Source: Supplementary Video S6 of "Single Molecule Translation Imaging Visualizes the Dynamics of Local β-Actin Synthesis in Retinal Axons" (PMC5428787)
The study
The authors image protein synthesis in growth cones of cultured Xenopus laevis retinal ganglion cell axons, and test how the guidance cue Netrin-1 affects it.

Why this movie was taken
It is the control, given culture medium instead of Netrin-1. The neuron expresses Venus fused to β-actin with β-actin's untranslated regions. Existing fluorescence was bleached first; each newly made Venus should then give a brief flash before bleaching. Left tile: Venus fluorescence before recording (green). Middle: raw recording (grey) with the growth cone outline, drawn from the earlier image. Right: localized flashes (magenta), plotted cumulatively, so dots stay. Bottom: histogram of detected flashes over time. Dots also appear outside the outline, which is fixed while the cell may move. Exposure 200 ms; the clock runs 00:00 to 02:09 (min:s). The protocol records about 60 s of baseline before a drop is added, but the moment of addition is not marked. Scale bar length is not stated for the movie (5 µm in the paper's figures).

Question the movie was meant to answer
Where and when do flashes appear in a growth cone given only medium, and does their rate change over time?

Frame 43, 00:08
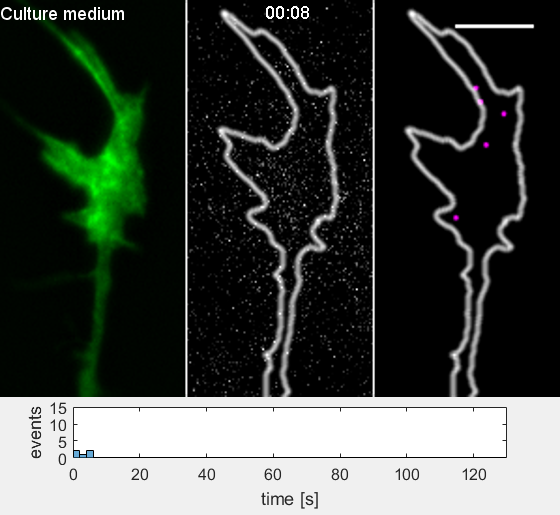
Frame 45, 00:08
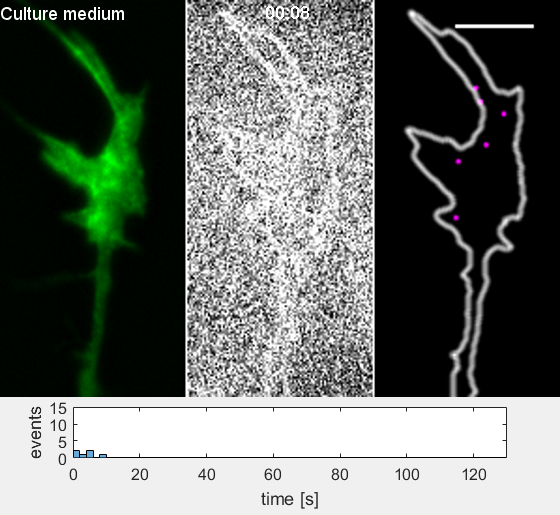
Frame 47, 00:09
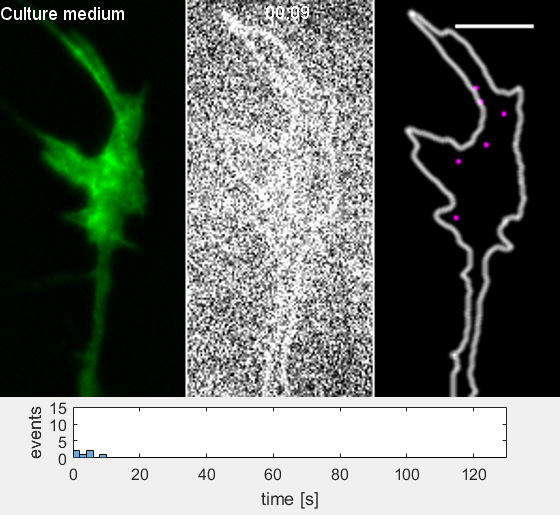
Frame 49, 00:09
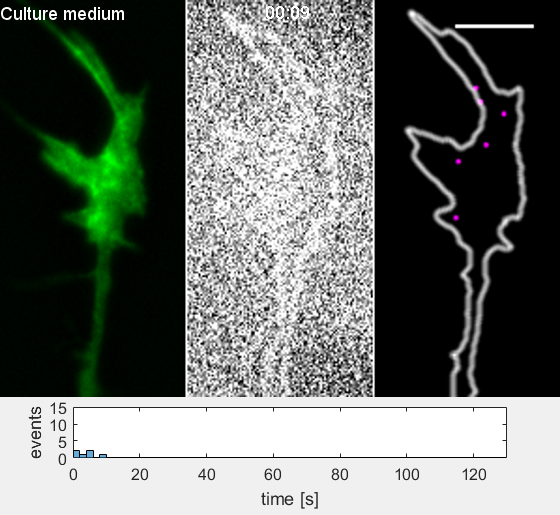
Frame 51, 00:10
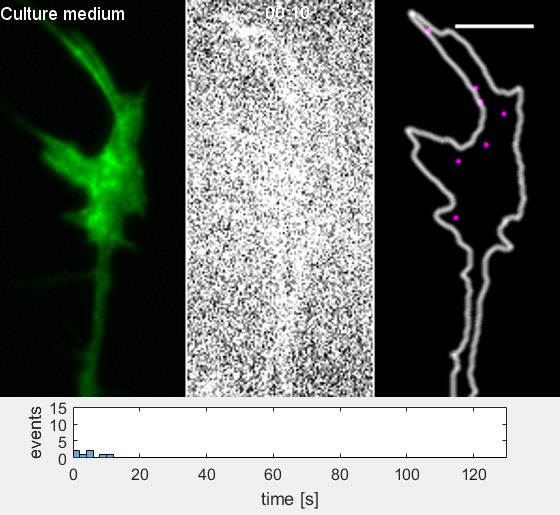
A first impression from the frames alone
Detections crowd around the flare: the disturbance may reawaken dark Venus or create false events. Eight of the first 13 events fall within about 5 s of the flare at 00:08, and only three follow in the next 10 s. Some are real compact spots (eighth and ninth flashes, and the filopodium-base spot at 00:12), so noise alone does not explain the cluster. YFP-family proteins are known to return from long dark states, especially under short-wavelength light. If the flare was stray or room light let in by handling, it could have switched old Venus back on and mimicked synthesis. The study's other recordings flare at a similar time, so the effect could be systematic. Small numbers and repeat counts are the simpler alternative.

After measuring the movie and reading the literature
Flash cluster coincides with the medium drop
In one control nerve growth cone, eight of 59 detected flashes fall in the six seconds when a drop of medium is added and the picture floods with light, but the cluster is within chance for such sparse counts, most of its flashes do not stand out from noise, and two sister movies with a similar flood show no excess.

The deciding experiment, adding a drop or light to fixed or translation-blocked cells, cannot be done on these videos, so the cause of the cluster stays untested.

In this control recording a growth cone expressing Venus-β-actin is watched for brief flashes taken as newly made proteins. The first reader saw detections crowd around a field-wide brightening near 8 s and proposed that light reawakened dark Venus.

The count is right: 5 events at 0-8 s, 8 at 8-14 s, 3 at 14-24 s, of 59. The brightening is real, from 21 to 170 within one kept frame, with a slow tail.

The paper supplies the timing. Figure 2b shows the same bars with treatment at t=0 after ten seconds of baseline, so treatment is at 10 s on the movie clock. All three movies flare at 8.8-9.6 s. The flare is thus very probably the drop going in. Its background has the same shape as before (rank correlation 0.83 to 0.98), which suggests laser-excited fluorescence rather than room light, though vignetting could imitate this.

The cluster alone gives P=0.006, but a quarter of random shuffles contain a window as full, the same movie has such windows again from 100 s, and against its own baseline P=0.14. The excess is absent in 2 of 2 other movies: 7 events against 7.9 expected, and 4 against 4.3. Each alone only marginally excludes an excess of the same size; together they disfavour it (P=0.005).

Two of seven recovered detections stand clearly above random places, against 33 of 46 at quiet times (Fisher P=0.037, or 0.19 if one borderline event is included). Failing this test does not prove an event false, since 13 quiet events fail too. A pair at frames 55/57 and a lasting shaft-edge spot are convincing by eye.

Some measurements go the other way. S6 has the largest flare, and at matched background its cell region is slightly brighter late after the flare (8.7 against 7.8 units); in the other two movies this measure falls. Clipping hides what the cell did right after the flare. A reactivation effect in this one cell is therefore not excluded. It is physically reasonable, since eYFP has a UV-activatable off-state, but nothing measured requires it.

My reading, about 70%: sparse-count chance, perhaps with repeats or weak detections, at the moment of the drop. Nothing biological is left as new; the flare usefully marks the drop in 3 of 3 movies.

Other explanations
1) Dark Venus reawakened by short-wave light (about 8%). For: eYFP has a UV-activatable off-state (PMC4571581); compact spots at two sites; S6 has the largest flare; at matched background the S6 cell region is slightly brighter late after the flare than before (cell minus background 8.73 vs 7.82, per-frame SD about 1, 68 and 22 frames, all 36 s or more after onset). Against: 0 of 2 other movies show an event excess; S6 itself has 3 events at 14-24 s (4.5 expected, not a significant deficit, P=0.34); pooled 14-24 s 23 vs 24.8, 10-30 s 49 vs 49.7; matched cell excess falls in S5 (-0.75 to -1.25) and S7 (6.7 to 2.6). During the flare the S6 cell excess stays at 23-38 units while background goes from 186 to 66, as an additive veil would give; saturation limits this.
2) Cell movement or focus shift from the drop (about 12%). For: the shaft-edge spot sits at the outline and lasts at least three kept frames (61-65), longer than the 0.4 s mean on-time; one detection lies outside the outline; Fig. S4 shows filopodia are highly motile. Against: no shape or focus change could be measured under the fixed outline; untested.
3) Real synthesis response to the drop (about 5%). For: coincides with treatment. Against: starts within about 1 s, while the paper gives a Venus maturation half-time of just under 2 min; no jump in S5 or S7.
Remaining 5%: none of these.

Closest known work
Nearest, opened: PMC5428787 (source) - same recording and same bars in Fig. 2b; differs only in not discussing the flare. Opened: PMC4571581 - eYFP long-lived off-state activated by UV; same fluorophore family, but DNA origami and fixed cells, no translation assay. Opened: PMC3528736 - riboflavin and pyridoxal speed GFP bleaching in medium; not about flares. Opened: PMC5957405 - Venus recovery after bleaching read as synthesis in bacteria (abstract); no passage on blinking or dark states found. Not opened, abstract only: PMC3520911 - photoblinking overcounts molecules in localization microscopy. Left as new: nothing biological; only the practical note that the unmarked drop addition is recognisable as a flare in 3 of 3 movies.

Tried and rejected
Flare-aligned pooling, scan statistic, window sensitivity, power check, spot amplitude against random windows with quiet-time positive control, noise-normalised spot rate, cell-excess test during the flare and at matched background, flare-map correlation. Weak ones: the noise-normalised spot rate (z>6: 0.41 per frame before, 0 in 45-53, 0.38 in 55-69, 0.13 in 71-99) shows no rise, but raised noise hides dim flashes, so it is not a valid negative. Display clipping makes the raw rise of cell-minus-background right after the flare (7.6 to about 24-38 in S6) uninterpretable: it could hide true cell brightening. Dot extraction recovers 56 in S6 and misses more in the others (histogram totals 171 and 93), so histogram counts were used for the tests quoted.

